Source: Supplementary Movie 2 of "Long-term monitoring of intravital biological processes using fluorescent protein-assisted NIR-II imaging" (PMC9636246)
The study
The authors use the infrared fluorescent protein iRFP713 as a genetically encoded probe for near-infrared II (NIR-II, beyond 900 nm) imaging in mice. They made a mouse line in which iRFP713 is switched on only in cells where Cre recombinase has acted, and crossed it with tissue-specific Cre lines.

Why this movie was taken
It belongs to the description of the cross with Pdx1-Cre (iRFP713 flox/flox; Pdx1-Cre), meant to express the probe in the pancreas, a deeply located organ. The mouse is filmed after laparotomy (abdomen surgically opened). Single greyscale panel; brightness is NIR-II fluorescence, with 690 nm excitation, a 900 nm longpass filter and an InGaAs camera. The related still images used 10 ms exposures. No labels, clock or scale bar are visible in the first and last frames; frame interval, total real time, mouse age and any handling of the tissue during filming are not stated. No control animal is described for this movie.

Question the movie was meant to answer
Where in the opened abdomen does the NIR-II signal come from in these mice?

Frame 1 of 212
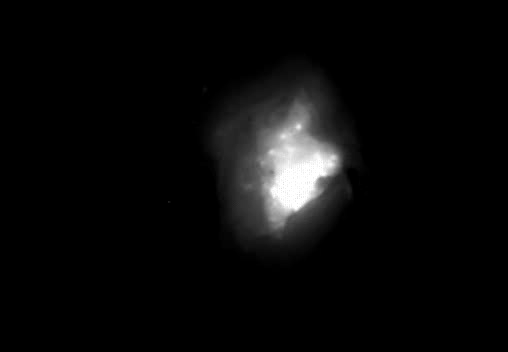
The pancreas is the intended light source here. In other work, Pdx1-Cre acts in embryonic pancreatic progenitors, and because the recombination is permanent, their acinar, duct and islet descendants all inherit the switched-on iRFP713 gene. The protein fluoresces only after binding biliverdin, which mammalian cells make by breaking down haem with haem oxygenase, so brightness reports both expression and chromophore supply. Its emission peaks near 713 nm, and this movie collects only the tail beyond 900 nm, where tissue scatters less light.

With the abdomen open, the signal is concentrated in one irregular, sharply bounded mass, with dimmer tissue extending from two ends and small bright foci along one flank. A soft, lobed sheet would suit mouse pancreas, which spreads through the mesentery between duodenum, stomach and spleen, but no organ can be named from this frame alone. Pdx1 also marks endoderm that forms duodenum and stomach, and is active in epidermis (PMC2962652). Chlorophyll from chow glows in stomach and intestine under red excitation, though far less beyond 1000 nm (PMC10075996). Any of these could contribute. The core is saturated, hiding differences in expression within it. The faint glow across the surrounding body is probably scattered light, with autofluorescence or Pdx1-lineage skin possible. The test is whether the signal stays with one identifiable organ.

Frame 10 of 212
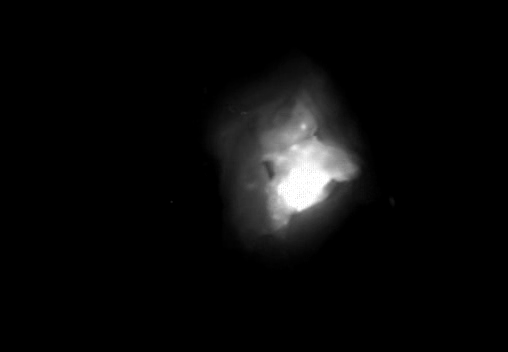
The brightly fluorescent tissue is being drawn sideways and stretched, and it behaves as a soft, mobile sheet. Little moves at first, then over the last few frames the side lobe lengthens, its knobbly margin smooths, and it dims. Stretching and unfolding probably leave fewer iRFP713-containing cells stacked along the light path; loss of the protein is not needed to explain this. A dark gap widens on the opposite flank, and a sharp step, briefly bridged by a thin strand, now separates the sheet from dimmer tissue above.

The topmost bright focus stays with that dimmer tissue, so the foci I grouped along one flank do not all belong to the sheet. The one-directional displacement suggests traction, with a faint object receding on the same side perhaps being an instrument; breathing or peristalsis would fit less well. Signal travelling with deformable tissue suits pancreas loosely held in mesentery, and makes chow inside gut a less likely main source, but does not yet identify the organ.

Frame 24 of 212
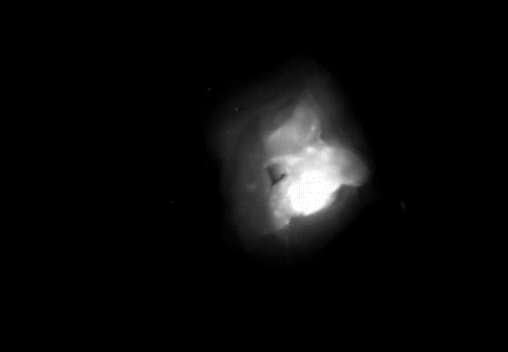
The fluorescent tissue slackens and is then pulled out again, deforming elastically while staying attached to its neighbours. After a small further pull, the side lobe springs back and rounds up, then lengthens past its earlier extent. The gap on the opposite flank narrows and reopens with it, into a wedge with dim tissue, perhaps a fold or mesentery, along its inner side.

This corrects my "one-directional" reading: the motion reverses. A cycle could suggest breathing, but the faint object moves in step, and displacement falls from object to lobe to the upper focus. The surrounding body also goes back and forth, by about a sixth of the lobe's travel, as if the mouse were tugged through its attachments. That gradient favours repeated traction, probably through an instrument.

The upper, dimmer tissue follows partway and its focus draws into a streak, so it is tethered to the sheet. The saturated core is smaller when stretched than when slack, which supports changing thickness and folding over bleaching or loss of iRFP713. Compliance suits pancreas in mesentery, but still does not exclude adjoining duodenum.

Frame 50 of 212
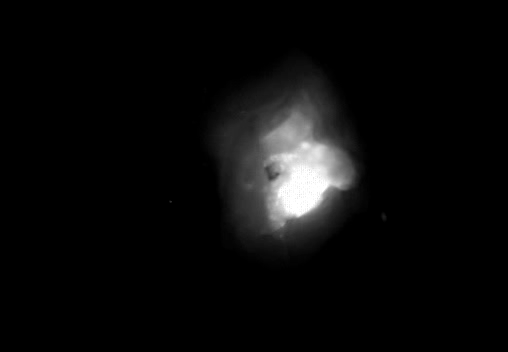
The fluorescent tissue is let down slowly after one last brief pull, and it shortens and thickens without losing its attachments. The side lobe reaches its farthest extent early in the interval, then retreats steadily and rounds off. The faint object follows the same outward and inward course, so the pace is probably set by easing traction rather than by the tissue's own recoil or by breathing.

At full stretch the upper tissue brightens briefly and its body-side edge shows a short bright rim, while its focus on the other side fades as a streak. The rim softens again as tension falls. Tension probably lifts or tilts that edge toward the camera, since iRFP713 content could not change and recover so quickly.

Meanwhile the wedge-shaped gap shrinks to a small pit and the saturated core spreads toward the upper margin by about a fifth. Stacking more iRFP713-containing cells along the light path would explain this; tilt could contribute. Recovery again argues against bleaching, and because core and upper tissue change in opposite directions, altered illumination is unlikely.

Small lumps remain along the flank by the gap. These are probably pancreatic lobules, but their identity, and any duodenal contribution, remains unresolved.

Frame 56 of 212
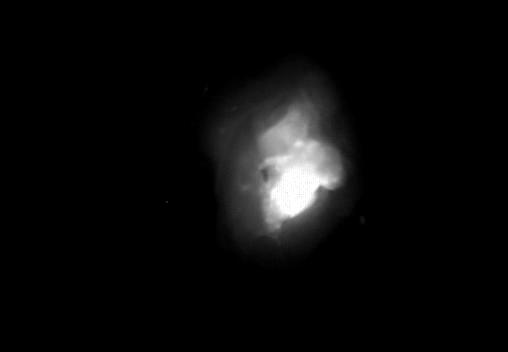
The fluorescent tissue keeps relaxing as traction eases, returning toward a compact, folded shape with its connections intact. Part of the displacement is shared by the surrounding body and even a faint spot outside it. This shared step is quicker than the release before it, the body surface brightens slightly as it begins, and the upper tissue moves away from the sheet just ahead of it. A breath or twitch of the mouse, rather than the pull alone, could explain it. Beyond that common movement, the side lobe retreats a little further than a bright focus at the sheet's own upper edge, and the faint object further still, which again fits a released pull better than active contraction of the tissue.

The lobe shortens and bulges, the notch beneath it deepens, and its lower edge brightens where it meets the saturated core. Folding there probably piles more iRFP713-containing cells along the light path; a new rise in expression is unnecessary. The dark pit also shallows and becomes hazier, as if its walls were closing or scattered light were filling it. Signal stays with the same pliable tissue, consistent with pancreas, but no landmark yet separates it from attached duodenum.

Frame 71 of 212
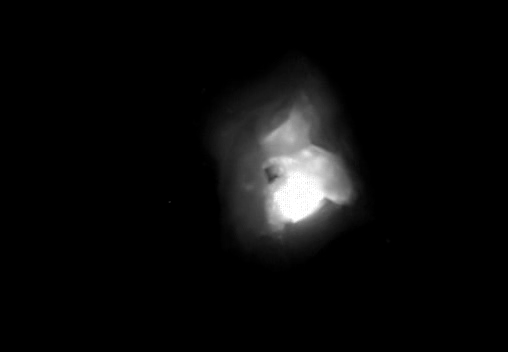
The fluorescent tissue is under tension again, so the relaxation in my last note has ended. First the surrounding body and the spot outside it drift back toward where they were before their quick shift, without a matching pull on the lobe, so that shift was brief and largely reversible, as a breath or twitch would be. Then the faint object moves outward and the side lobe follows, extending more directly away from the upper tissue than in earlier pulls. The sheet's own focus moves less, the pit less still, and the spot outside the body only drifts slightly, a gradient that again suggests traction. The pull builds gradually, then quickens at the end.

During that last step the lobe's upper border straightens into a taut edge, and the upper tissue draws into a sharper-edged peak, so the two are still mechanically linked. The pit opens and darkens while the saturated core withdraws from its upper margin and from the base of the lobe, probably because folds there are unstacking, though tilt or better focus could add to the change.

The sheet's focus is distinct from the topmost focus I described first, which stayed in the upper tissue and faded there as a streak. The organ itself remains unidentified.

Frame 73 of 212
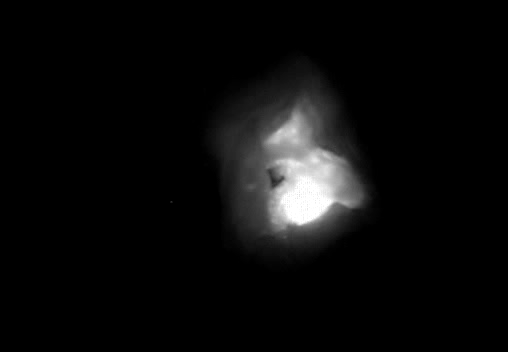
The pull now carries the bulk of the fluorescent tissue with it, not just the side lobe. The lobe travels furthest, the saturated core and the sheet's own focus less, and the pit and upper tissue less again, all beyond a small common drift. The core is therefore mobile too and probably continuous with the lobe, as expected of pancreas slung in mesentery. The faint object moves ahead, then is lost from view.

The pit widens into a wedge and the core's upper end narrows as folds probably open. Fine streaks along the lobe's taut upper border could be small pleats aligned with the tension.

The upper tissue brightens and shows several small foci, while a dim band separates it from the sheet. The surrounding body does not brighten, so this is probably local uncovering, tilt or sharper focus rather than new iRFP713. The band could be thinned connecting tissue or a weakly fluorescent overlying layer. The foci could be pancreatic lobules, but duodenum remains possible. One of them lies along the body-side edge, about where a bright rim appeared at full stretch in the earlier pull, so tension may present the same structure again.

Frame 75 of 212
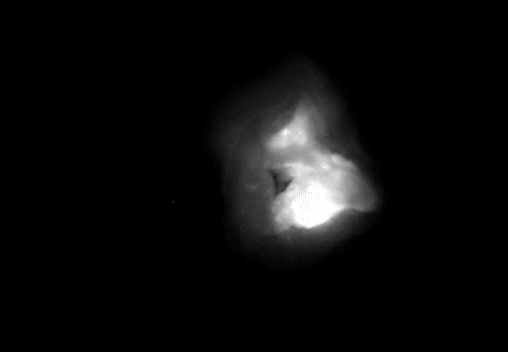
The sheet is drawn further the same way, and its attachments now show where it is held. The lobe leads, the core and the sheet's own focus follow close behind, and the upper tissue trails. The gap's body-side wall barely exceeds the common drift while its sheet-side wall moves away, so the opening grows between mobile tissue and a relatively anchored side.

The flank between gap and core broadens, exposing more lumpy tissue, and the core's upper end narrows slightly. The sheet is probably spreading there, leaving fewer iRFP713-containing cells along each light path. The lobe's upper border breaks into distinct bumps, so some of the streaks I called pleats may instead be lobules.

A brighter bridge now links the upper tissue to the sheet at the lobe end of the dim band, so the band does not fully separate them. One focus in the upper tissue sharpens, probably through tilt or uncovering. Lobulated, continuous, pliable tissue favours pancreas, but attached duodenum still cannot be excluded.

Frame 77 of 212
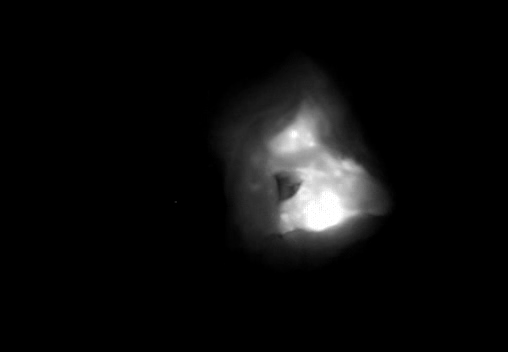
The pull continues over both frames, and strain now reaches further into the attachments. The lobe and the sheet's own focus travel furthest, with the core close behind. In the upper tissue, the main focus moves well beyond the common drift while the body-side end hardly does, so this tissue is itself being stretched rather than simply trailing. The gap's body-side wall also yields slightly, which makes it compliant rather than fixed. The gap still widens, and faint strands within it could be mesentery or small vessels.

The saturated core shrinks, mostly on its gap side, and the flank there spreads into distinct lumps. That fits iRFP713-containing lobules spreading into a thinner layer. The main upper focus meanwhile brightens to saturation and a second focus at the upper tissue's sheet-side edge becomes clear, while the sheet's own focus softens, so tilt or focus probably contributes, and a uniform brightening cannot explain both. Multiple lumps in connected, stretchable tissue support pancreas, but a duodenal contribution remains possible.

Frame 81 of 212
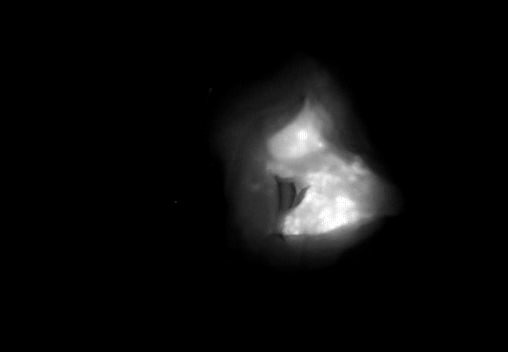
The sheet spreads until its core, until now one saturated mass, resolves into separate bright patches with dimmer tissue between them. This fits a folded stack of iRFP713-containing pancreatic lobules opening into a thinner layer, and fits less well with one smooth gut loop filled with fluorescent chow, although attached duodenum could still contribute. At first the surrounding body and the spot outside it are dragged along with the sheet. They then slip back to where they began while the sheet holds its place, so the stretch between sheet and body keeps growing to the last frame. Traction is probably being held against a mouse that yields and then settles back.

By the end the gap's body-side wall has barely moved while its opposite edge is drawn away, and the faint strands I noted become a web dividing the gap in two. This is probably mesentery or thin connective tissue under tension.

The upper tissue keeps its brightness, with its main focus already saturated, while the core loses about two thirds of its fully saturated area. A uniform change in illumination or bleaching cannot explain both. Stretching alone should not keep tissue that bright, so tilt or uncovering probably contributes there.

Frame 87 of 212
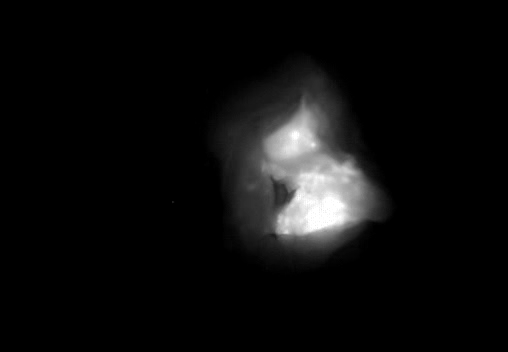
The stretched sheet is slackening and refolding, so the hold I inferred in my last note gives way to a steady release. The mouse's body slides back too, by about half as far as the lobe, as expected if the pull had dragged the whole animal. Beyond that shared movement, the sheet-side edge of the gap and the lobe move back furthest, the upper foci return partway, and the gap's body-side wall barely moves. That gradient again suggests easing traction, with some elastic recoil possible.

The bright patches fuse progressively into one saturated core. Lobules containing iRFP713 are probably piling up again along the light path, so the patchiness reflected how far the tissue was spread, although saturation now hides any boundaries that remain. Recovery at this pace again argues against bleaching, and tilt could contribute. The upper tissue does not brighten with the core, so a uniform increase in illumination is unlikely.

The gap shrinks, but its web still divides it, as slackened mesentery or connective tissue would. Reversible lobulated folding favours pancreas, without excluding attached duodenum.

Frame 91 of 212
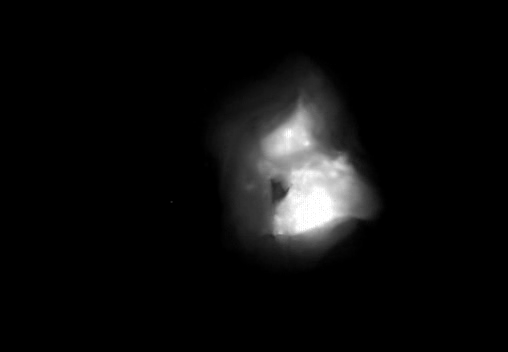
The sheet continues to slacken, and the shortening now lies largely within the core itself. Beyond a small common drift, the lobe and the core's lobe-side edge return furthest and the upper foci about half as far, while the body-side end of the core barely moves. The core therefore crumples toward its anchored end, at a steady pace that still fits traction being eased, perhaps with elastic recoil.

The saturated area rises and extends toward the gap, as expected if iRFP713-containing tissue stacks deeper along the light path; new expression need not be invoked. The gap shrinks, and the web dividing it collapses to a notch beside the sheet, consistent with mesentery or connective tissue losing tension.

Lumps along the lobe's upper border keep their arrangement as tension falls, and one becomes more distinct. Tension-aligned pleats should relax, so lobules are now the better reading. This favours pancreas, though duodenum attached to it could still contribute.

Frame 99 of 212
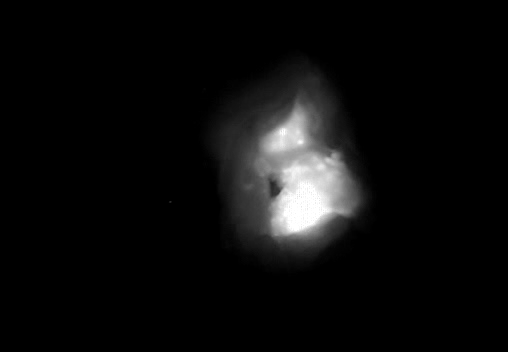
The sheet keeps slackening at a steady pace, and most of the shortening has moved outward into the side lobe. Beyond a small common drift, the lobe tip returns furthest and the core's lobe-side edge about half as far, while the gap's body-side wall barely moves. This still fits traction being eased.

The saturated core also shifts toward the gap, with a small rise at its upper margin, and narrows the unsaturated flank there. Crumpling toward the anchored end therefore continues, probably stacking more iRFP713-containing tissue along the light path. The lobe bulges and stays brighter closer to its edge, as thickening would produce, while the gap shrinks further.

The lumps along the lobe's upper border stand out as rounded bumps with a small dark cleft behind them, and they swing slightly as a group toward the upper tissue. Their persistence at lower tension further supports lobules over stretch pleats. This favours pancreas, although without a visible landmark attached duodenum remains possible.

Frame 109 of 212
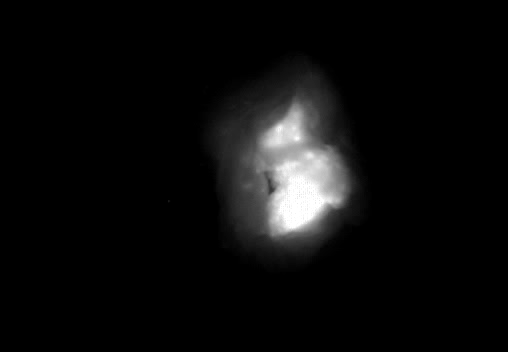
The sheet keeps slackening steadily and now folds toward the upper tissue as well as toward its anchored end. Beyond a slight common drift, the lobe tip returns furthest and the sheet's own focus moves nearly as far, closing on the upper foci, which shift much less. The gap collapses to a slit, mainly because its sheet-side edge approaches a nearly stationary body-side wall, as expected when slack returns to mesentery.

In the last two frames the upper tissue jerks away from the sheet, its peak and foci together, faster than anything in the release. The body moves slightly as well. Easing traction would not do this, so it is probably a breath or twitch, as around frame 54.

The lobe rounds up, its lower border brightens beside a deeper notch, and the saturated core broadens. Thicker folds of iRFP713-containing tissue probably account for this. Meanwhile the upper tissue's main focus loses most of its saturated area, the reverse of its brightening under tension, so tilt fits better than a change in expression or illumination.

The bumps on the lobe's upper border fade into a smoother outline, so I leaned too heavily on their persistence as evidence for lobules; folding, defocus or relaxed pleats could each explain their loss. Pancreas remains likely, with attached duodenum possible.

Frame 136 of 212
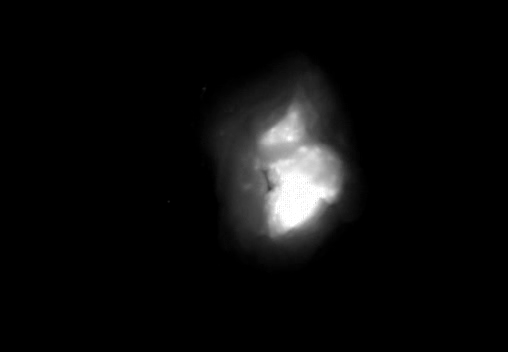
The sheet settles toward a slack, folded resting shape: the retreat continues to about frame 123, then almost stops, which fits traction nearly spent, perhaps with viscoelastic settling.

On top of this the mouse itself moves twice. The jerk of the upper tissue in my last note reverses by about frame 114, with the body surface and the spot outside it shifting and returning a frame or two later. The same brief excursion repeats over frames 131 to 136, about 22 frames after the first. Upper tissue and body move in different directions and at slightly different times, so camera shake alone is unlikely. Together with the shift near frame 54, these suggest breathing, though twitches are possible.

Strain now relaxes in the upper tissue too. Its sheet-side focus, now its brightest, moves sideways about as far as the lobe tip and the sheet's own focus, while its body-side edge hardly moves. It is therefore shortening, which supports a mechanical link to the sheet. The dim band narrows but still separates them.

The gap thins but stays open. The saturated core broadens into the lobe's base and lower border as folds containing iRFP713 probably stack there, while the upper tissue's former main focus fades, probably through tilt or defocus. Pancreas remains likely; duodenum is not excluded.

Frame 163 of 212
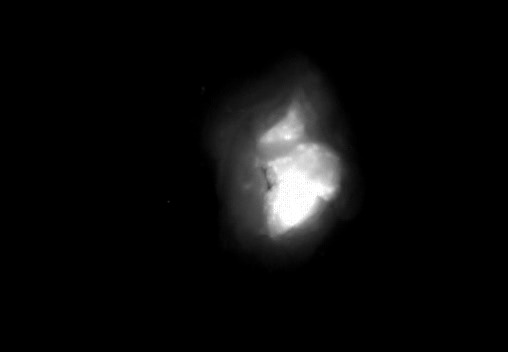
The sheet is close to its slack resting state and only creeps further inward, with no new pull. The lobe edge, the sheet's own focus and the upper focus end slightly nearer the anchored side, while the spot outside the body ends where it began. Residual easing of traction or viscoelastic settling could both explain this. The gap narrows to a thinner slit, and the saturated core rises slightly as iRFP713-containing folds probably settle together.

The upper tissue makes another brief excursion, moving away from the sheet to a peak at frame 154 and returning by about 158. The body surface brightens, and the body and the outside spot shift one to two frames later, then return. This repeats the sequence near frames 110 and 133, at a spacing of a little over 20 frames, so breathing is now more likely than isolated twitches.

The sheet-side upper focus stays saturated without tension, whereas the former main focus, saturated under the strong pull, stays dim. The two respond differently, which suits local tilt or focus better than a change in iRFP713. The sustained signal gives no sign of bleaching, though saturation could hide some. Pancreas remains likely, duodenum unresolved.

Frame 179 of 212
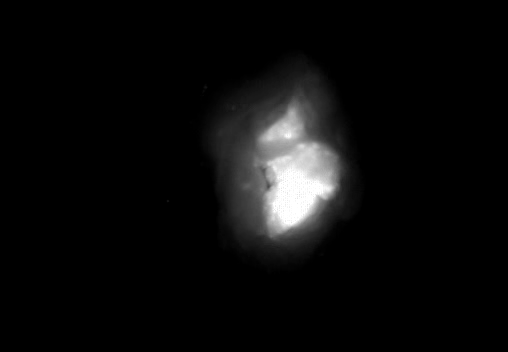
The sheet now rests slack and nearly still until about frame 177, with only a barely detectable inward creep of the lobe, so little tension is left to relax. The lobe, the core and the slit-like gap hold their shapes. The core stays saturated over the same area; no bleaching or new iRFP713 expression is evident, although saturation could hide small changes.

Over the last two frames the upper tissue moves away from the sheet again, its peak and focus together. The body surface and the spot outside it begin to shift as well, and the lobe and core barely exceed that common movement. The mouse is probably taking another breath: this is the same opening step as near frames 110, 133 and 154, about 25 frames after the last, while renewed traction would have moved the lobe most. The return is not yet visible. The resting tissue adds no landmark: pancreas remains likely, with attached duodenum unresolved.

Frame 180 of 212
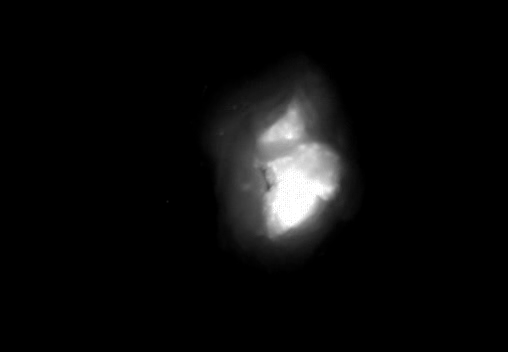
The upper tissue is at the height of its excursion while the sheet stays at rest. Within this one frame its peak remains displaced away from the sheet, but its focus slides sideways toward the lobe side and starts to drop, and the body surface keeps shifting. The lobe, core and slit barely exceed that common movement, so renewed traction, which moved the lobe most, is unlikely.

The order is the one seen near frames 110, 133 and 154: the upper tissue moves first and the trunk follows a frame or two later. A breath would explain this if the chest or diaphragm moves the upper tissue before the rest of the body wall, although its attachment cannot be seen. If it is breathing, a similar movement should recur about 25 frames from now.

The focus stays saturated and changes shape only slightly as it moves, so no change in iRFP713 needs to be invoked. Pancreas remains likely, with duodenum unresolved.

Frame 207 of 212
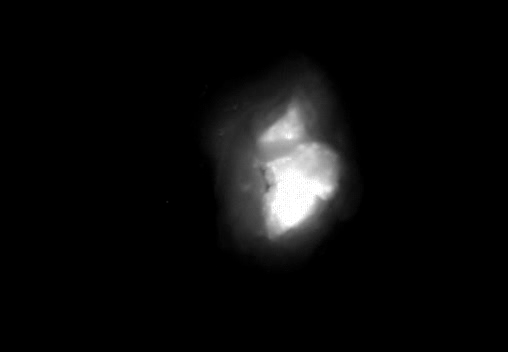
The mouse is probably breathing: the upper tissue repeats its brief excursion close to when my last note predicted. The one under way at frame 180 finishes by about frame 184, with peak, focus, body surface and the spot outside the body all returning. A quiet stretch follows until about frame 204. By frame 207 the upper tissue is displaced again, its focus almost at its frame 180 position, and faint body-surface spots reappear much as they were then. Events near frames 110, 133, 154, 180 and 206 are separated by about 21 to 27 frames, brief movements with longer pauses between them, which favours breathing over isolated twitches. Without a frame interval, the rate cannot be checked against known mouse breathing, and this return is not yet seen.

The sheet has little motion of its own. Its lobe creeps inward only slightly, and the slit pinches partway along, as residual slack would allow. The saturated core keeps nearly the same area, so neither bleaching nor a change in iRFP713 is evident, within the limits of saturation. Breathing says nothing about which organ glows: pancreas remains likely, duodenum unresolved.

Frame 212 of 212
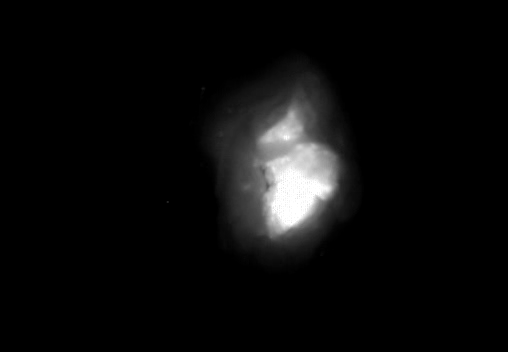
The upper tissue drops back while the sheet stays at rest, completing the latest excursion and supplying the return missing from my last note. The peak and bright focus linger for a frame, then drop back toward the sheet over frames 208 to 210, fastest at the end. The body surface and the spot outside the body reach their greatest shift near frames 208 to 209 and then start back, again lagging the upper tissue. The lobe, core and slit barely exceed this common movement, so this is not renewed traction. The return resembles the one over frames 181 to 184, about 27 frames earlier, strengthening the case for breathing, although the unknown real-time spacing leaves it unproven.

The core remains saturated over nearly the same area, so no bleaching is evident. Across the movie, the strongest signal stays with one soft, tethered sheet that unfolds and refolds. This favours iRFP713-expressing pancreas over fluorescent chow in gut, but without a landmark or control, Pdx1-lineage duodenum and tissue autofluorescence may still contribute.

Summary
In this cross, Pdx1-Cre should permanently switch on iRFP713 in the pancreatic lineage, and the protein fluoresces once it binds biliverdin. The movie mainly shows how this bright tissue is suspended and deforms, not a change in expression. At frame 1 it is a compact, partly saturated mass. Probable instrument traction stretches it by frame 10, slackens, re-stretches it to a maximum near frame 28, and eases to about frame 58. A stronger pull builds by frame 71 and peaks near frames 81 to 82, dragging the whole mouse slightly, when the core opens into bright patches and a web-like connection, perhaps mesentery, spans the gap. The sheet then refolds and the core fuses again, with motion nearly stopping after about frame 123. Recovery of brightness on refolding fits changing tissue thickness better than bleaching or altered expression, although saturation hides small changes. Brief, regularly spaced excursions of the upper tissue and body, near frames 54, 110, 133, 154, 180 and 207, are superimposed and are probably breaths.

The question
Partly. The strongest signal comes from one soft, tethered, lobulated sheet in the opened abdomen, with a dimmer, mechanically linked piece above it. Frames 71 to 87 show this best: the signal travels with the pulled tissue, and the core resolves into patches at frame 81 before fusing again. Frames 136 and 212 show it still bright after release. This favours pancreas over fluorescent chow in a gut loop. The glow of the nearby body surface falls by about a fifth when the sheet is stretched and recovers when it refolds, so much of it is probably light scattered from the sheet, though shading by an instrument is possible. However, no stomach, spleen or duodenum is identifiable, and no control animal is described, so Pdx1-lineage duodenum or distal stomach and autofluorescence could contribute, and Pdx1-lineage skin (PMC2962652) could add to the body glow. The movie cannot show which cell types glow.

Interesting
First, the sheet does not fully regain its starting arrangement. A dim band and slit absent as such at frame 1 remain at frame 212, and the fully saturated area ends about a fifth larger. Refolding, tissue creep or slight separation of connective tissue could explain this. The difference is clear, its cause uncertain. Controlled-force stretching followed by histology would test it.

Second, small bright foci stand out in the upper tissue and along the sheet. They are several separate structures: one upper focus saturates under the strong pull and fades afterwards, while its neighbour saturates only in the slack state. Tilt or depth therefore affects their brightness. They could be thick lobules, islets, cells with more iRFP713 or biliverdin, or gut contents. I have low confidence in any one. Chow glows in stomach and intestine under red light, but far less beyond 1000 nm (PMC10075996), so a longer filter, shorter exposures, chlorophyll-free chow, Cre-negative littermates, and sections stained for insulin, amylase and iRFP713 would separate these.

Third, the excursions recur about 21 to 28 frames apart, allowing for one likely to be hidden by the strong pull. The upper tissue moves first and the trunk follows a frame or two later, which camera shake alone would not produce. Breathing transmitted through an attachment near the chest or diaphragm is plausible, with fairly good confidence in the rhythm and less in the attachment. Mean rates in mice given anaesthetics run from about 70 to 260 breaths per minute depending on the drug and dose (PMC8493718), so breathing would need roughly 30 to 110 frames per second. The recording's frame rate or a synchronized respiration sensor would test it.

